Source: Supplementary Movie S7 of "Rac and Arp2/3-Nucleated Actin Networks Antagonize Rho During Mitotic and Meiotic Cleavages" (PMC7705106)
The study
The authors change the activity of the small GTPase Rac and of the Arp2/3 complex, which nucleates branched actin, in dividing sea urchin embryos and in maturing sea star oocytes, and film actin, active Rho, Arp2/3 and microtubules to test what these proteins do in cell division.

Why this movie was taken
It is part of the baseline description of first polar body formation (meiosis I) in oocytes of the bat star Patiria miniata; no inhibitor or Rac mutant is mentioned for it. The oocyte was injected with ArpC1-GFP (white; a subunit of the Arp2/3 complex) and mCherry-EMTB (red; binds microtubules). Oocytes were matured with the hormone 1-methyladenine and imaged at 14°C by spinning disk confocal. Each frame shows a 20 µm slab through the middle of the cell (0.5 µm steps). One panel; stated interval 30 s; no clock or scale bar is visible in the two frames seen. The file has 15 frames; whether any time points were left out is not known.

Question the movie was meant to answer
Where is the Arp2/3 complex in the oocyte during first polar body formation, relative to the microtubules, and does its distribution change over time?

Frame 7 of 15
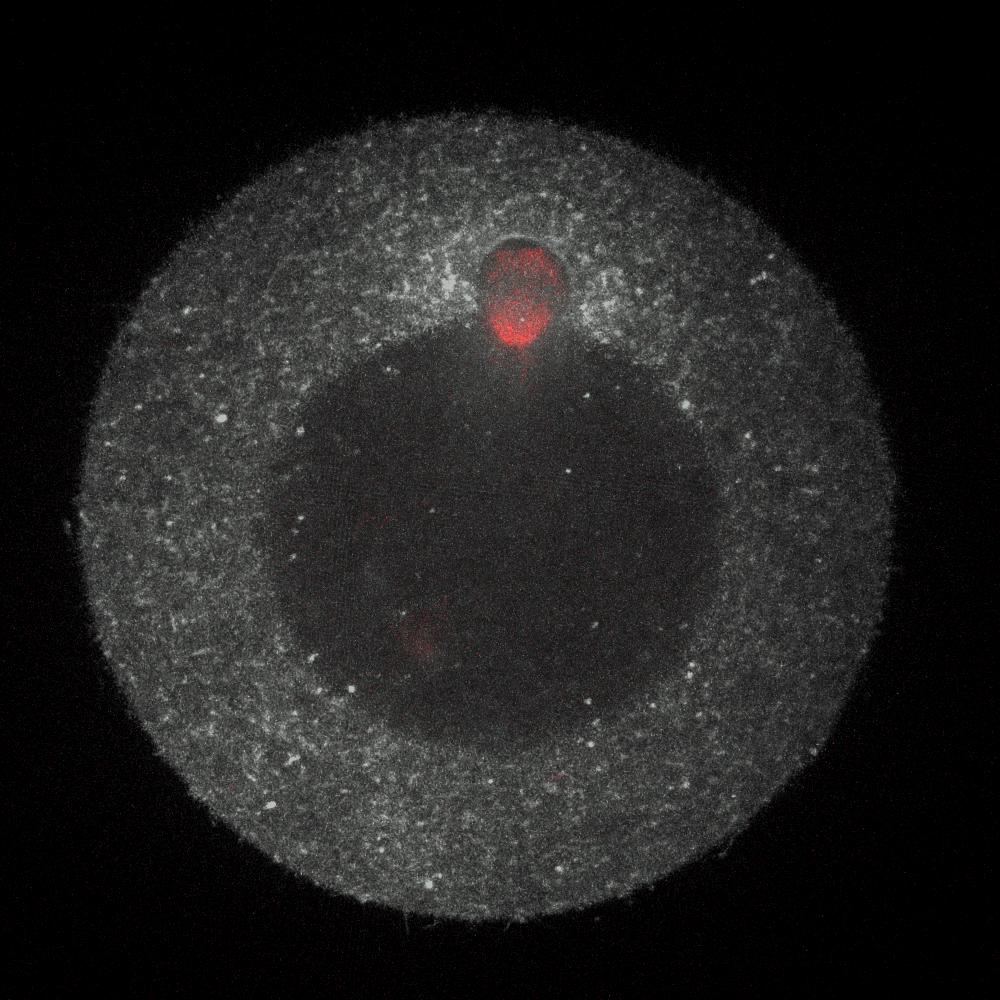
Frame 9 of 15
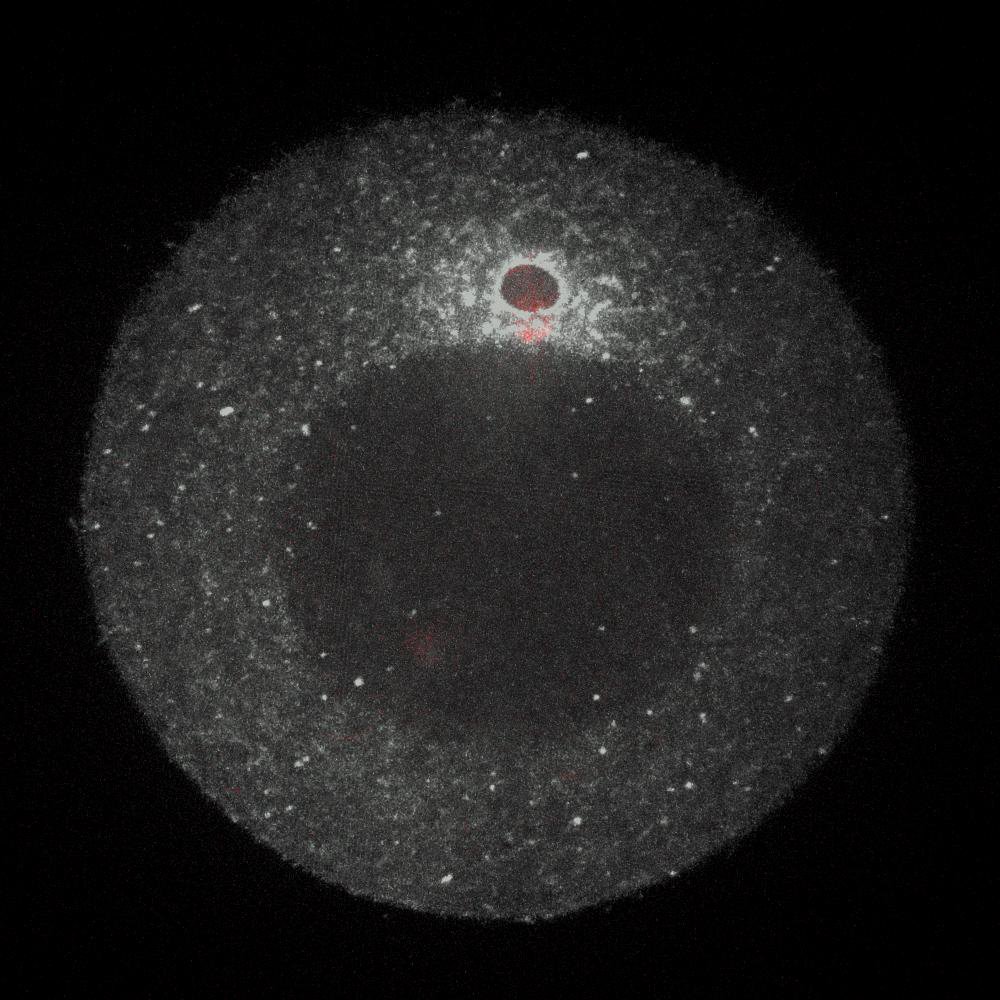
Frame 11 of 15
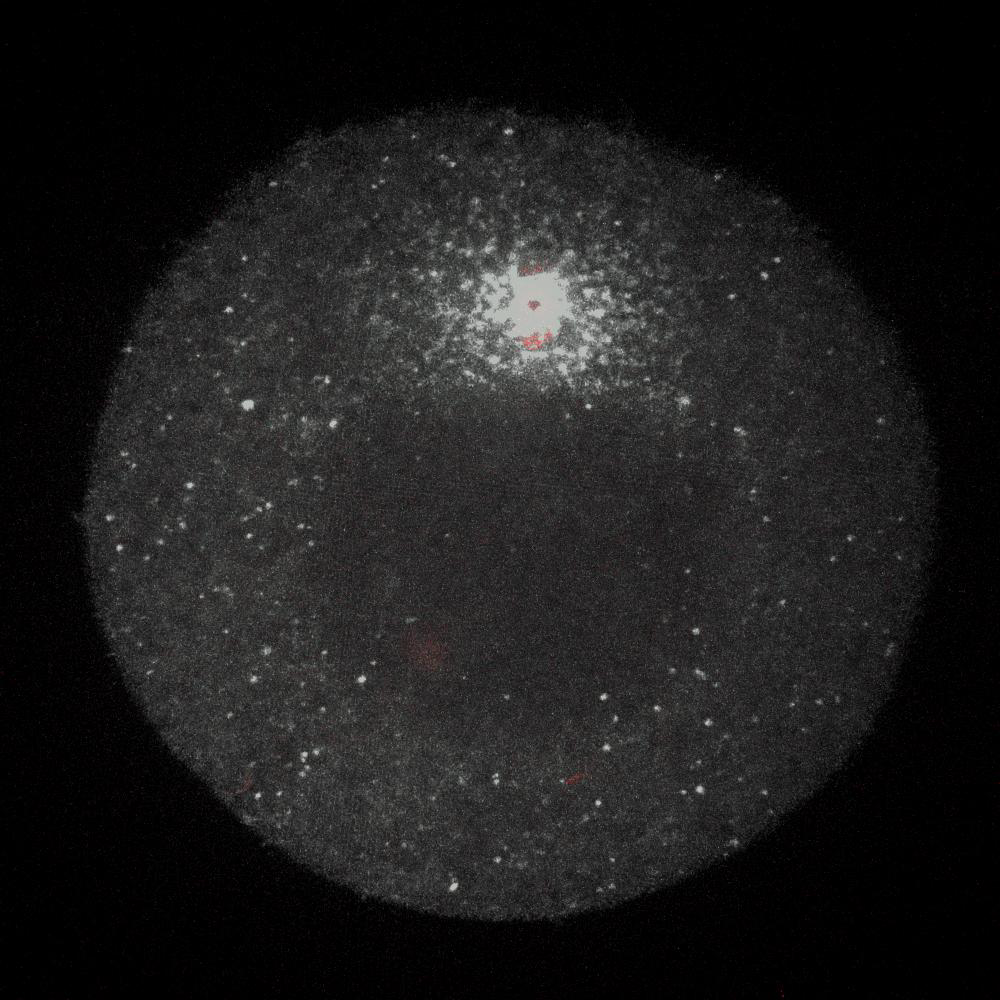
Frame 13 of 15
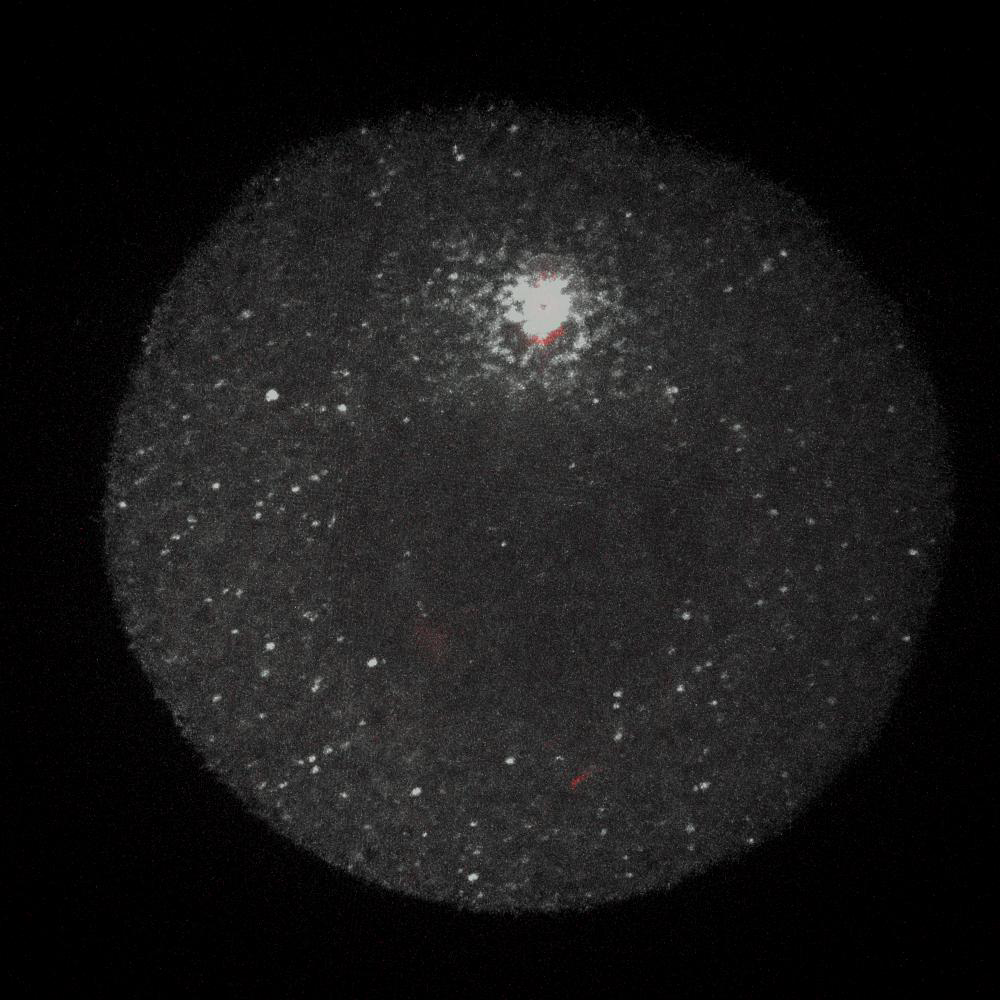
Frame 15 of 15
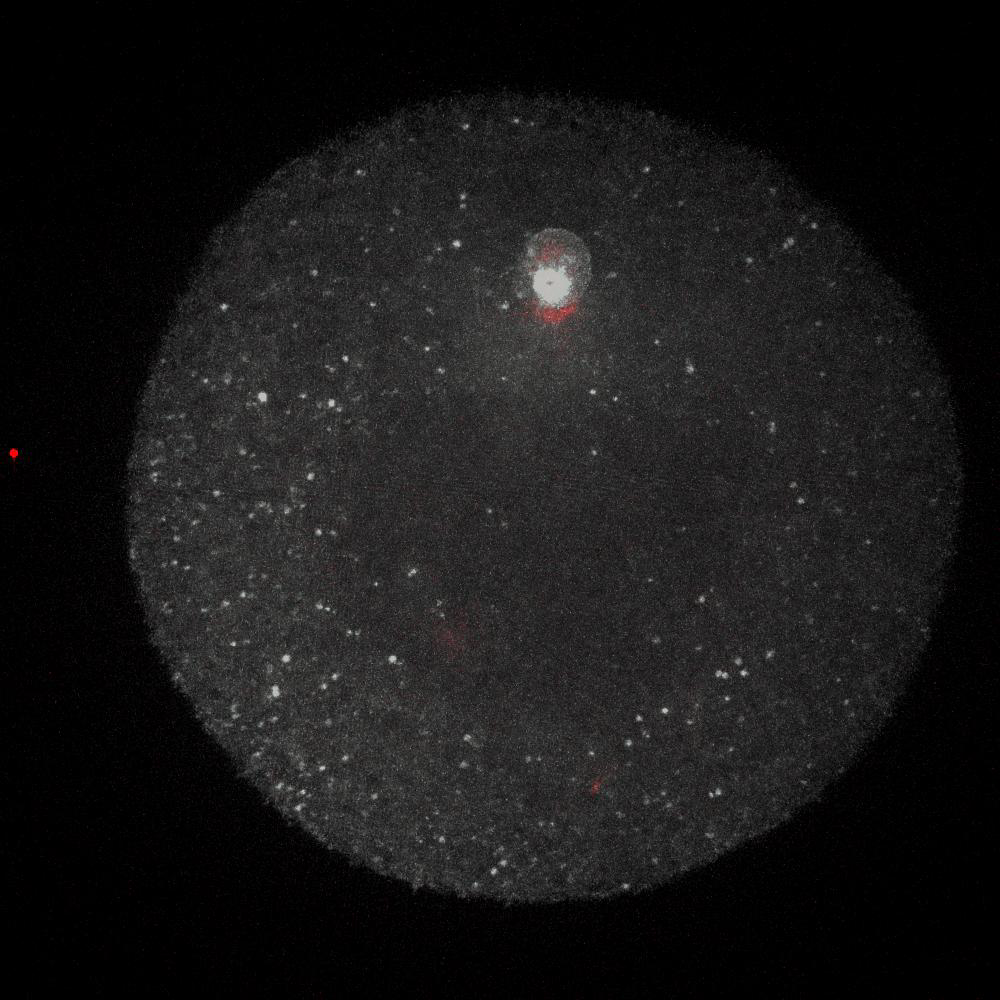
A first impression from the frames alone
A diffuse halo returns near the retained half-spindle as the cortical response ends. Seen: in frames 14-15 a soft glow lies around and below the crescent, resembling the early perispindle halo, while the surrounding clusters vanish. The notes do not describe this return. Inference: the protein may cycle between a perispindle pool and the cortex with each meiotic division, resetting for meiosis II. Out-of-focus light from the saturated plug is the main alternative, although the plug is shrinking as the glow becomes clearer.

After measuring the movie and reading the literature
Halo under polar body was never lost
In the one cell filmed, the faint glow below the new polar body is real but was there in every frame and was covered for a time by brighter surface signal, and the file labelled as an Arp2/3 movie is a copy of the paper's active-Rho movie.

What cannot be tested comes first: there is no inert GFP control, no raw stack and no frame after frame 15, so what the zone is made of and whether anything resets for meiosis II stay open. One oocyte was filmed.

The glow is real, but two parts of the claim fail: the protein named and the return.

The protein. All 15 of 15 frames of Video_7 are pixel-identical to Video_6, captioned as rGBD-GFP, a sensor of active Rho. Figure 4A shows which label is right: its active-Rho row is this cell by eye, while its ArpC1 row shows a broad cytoplasmic signal with label at the protruding spindle pole, as the text says. The supplied S7 file is almost certainly a duplicate of S6 and bears on Rho, not Arp2/3.

The return. In frames 14-15 a smooth glow lies below the retained half-spindle. It outlasts the plug, whose saturated area shrinks fivefold. But the zone was never absent: with the moving cell registered, it exceeds its flanks in 15 of 15 frames in each of three depth bands. Nearest the spindle the excess is 11.5 grey levels at the start, 8 to 9 in frames 7-8, and about 7 at the end. Bright, textured cortex covers it in between and then fades. Against this, the zone divided by deep cytoplasm is about 5% higher in frames 14-15 than in frames 6-8, so a small refill is not excluded.

Sister movies. In 4 of 5 independent rGBD oocytes a diffuse zone persists; Q61L Rac lacks a distinct one. A similar disc appears with GFP-tubulin in one T17N oocyte in Figure 4D. I infer the former germinal vesicle region, in keeping with the animal-pole pool of nuclear cyclin B in starfish (PMC5636809).

Exchange of probe has support elsewhere. In the CK-666 oocyte, 1 of 5, the zone falls 19% as the cortical wave rises and partly recovers as it fades (detrended correlation -0.97 over serial frames). The DMSO and WT Rac oocytes also dip and recover, but while changing shape. Uptake of soluble probe by the cortex is the simplest cause, and is inferred; focus shift is not excluded.

The paper's figures show the zone; no passage I found discusses it. What is left as new is the file duplication: S7, as supplied here, shows Rho. The next checks are the authors' original S7 and inert GFP imaged through meiosis II.

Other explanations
1. Arp2/3 cycles between a perispindle pool and the cortex (first reader): about 0.01 for this movie. The probe is not ArpC1; the ArpC1 row of Fig. 4A shows a broad cytoplasmic signal and label at the protruding pole. Whether Arp2/3 does so in other data is untested.
2. The soluble rGBD pool is drawn down by the cortex and refills, causing the change in frames 14-15: about 0.17. For: the possible 5% rise; in the CK-666 oocyte (1 of 5) the zone falls 132 -> 107 as cortex rises 61 -> 114, then reaches 122 as cortex returns to 61; detrended Spearman -0.97 over 18 serially dependent frames, so its p value overstates the evidence. Against: excess over flanks does not rise above frames 7-8 in the nearest band; in CK-666 the zone minimum lags the cortex peak by 1-2 frames and the zone/deep ratio recovers only from 2.12 to 2.26-2.28, from 2.44-2.49 at the start.
3. Blur or scatter from the saturated plug: about 0.08 as main cause. May add to frames 10-13; does not explain persistence or asymmetry.
4. Residual cortex near the furrow: about 0.04; texture is lost while the floor stays.

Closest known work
Nearest: PMC5636809, Bischof 2017 (passages opened). Same: rGBD marks a transient cortical Rho band in starfish oocytes, and cyclin B-EGFP released from the nucleus stays concentrated at the animal pole. Differs: the cyclin gradient collapses with the wave, and no rGBD zone is described in the passages read. Left as new: only the S6/S7 file duplication and an undiscussed rGBD zone; neither is a new mechanism.
PMC7705106 (source, passages opened): same cell under its right label in Fig. 4A.
PMC9206115 (passages opened): RGA-3/4 leaves the cortex between meiosis I and II and returns in metaphase II. Same: cycling between divisions. Differs: a RhoGAP, at the cortex.
PMC5788506 (passages opened): F-actin network in the nuclear region after envelope breakdown. Differs: actin, minutes after breakdown.
PMC6264906 (search listing only): flows driven by surface contraction. Terasaki 1994, cited in PMC5636809, on cytoplasm redistribution at germinal vesicle breakdown: not opened.

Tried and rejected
Plug blur as full cause. Deep excess against plug area: rho -0.20 (15 frames) and 0.29 (frames 9-15), neither significant; too few points to exclude blur. First measurement in fixed image coordinates gave exact equality of frames 6-8 and 14-15; registration (cell moves about 80 px right, 22 px up) weakened this to within about 5%. WT Rac zone/lateral ratio 1.19 -> 1.00 -> 1.16 dips and recovers, which would favour refill, but flank boxes may catch cortex and the cell deforms; Q61L Rac 0.85-1.02. DMSO ratio 1.36 -> 1.24 -> 1.36 also dips and recovers during deformation. Automatic red centroids failed under the plug, so axis x was hand-set. Positive control: early halo gives +28/+29 over flank at y 350-370 in frames 1-2.

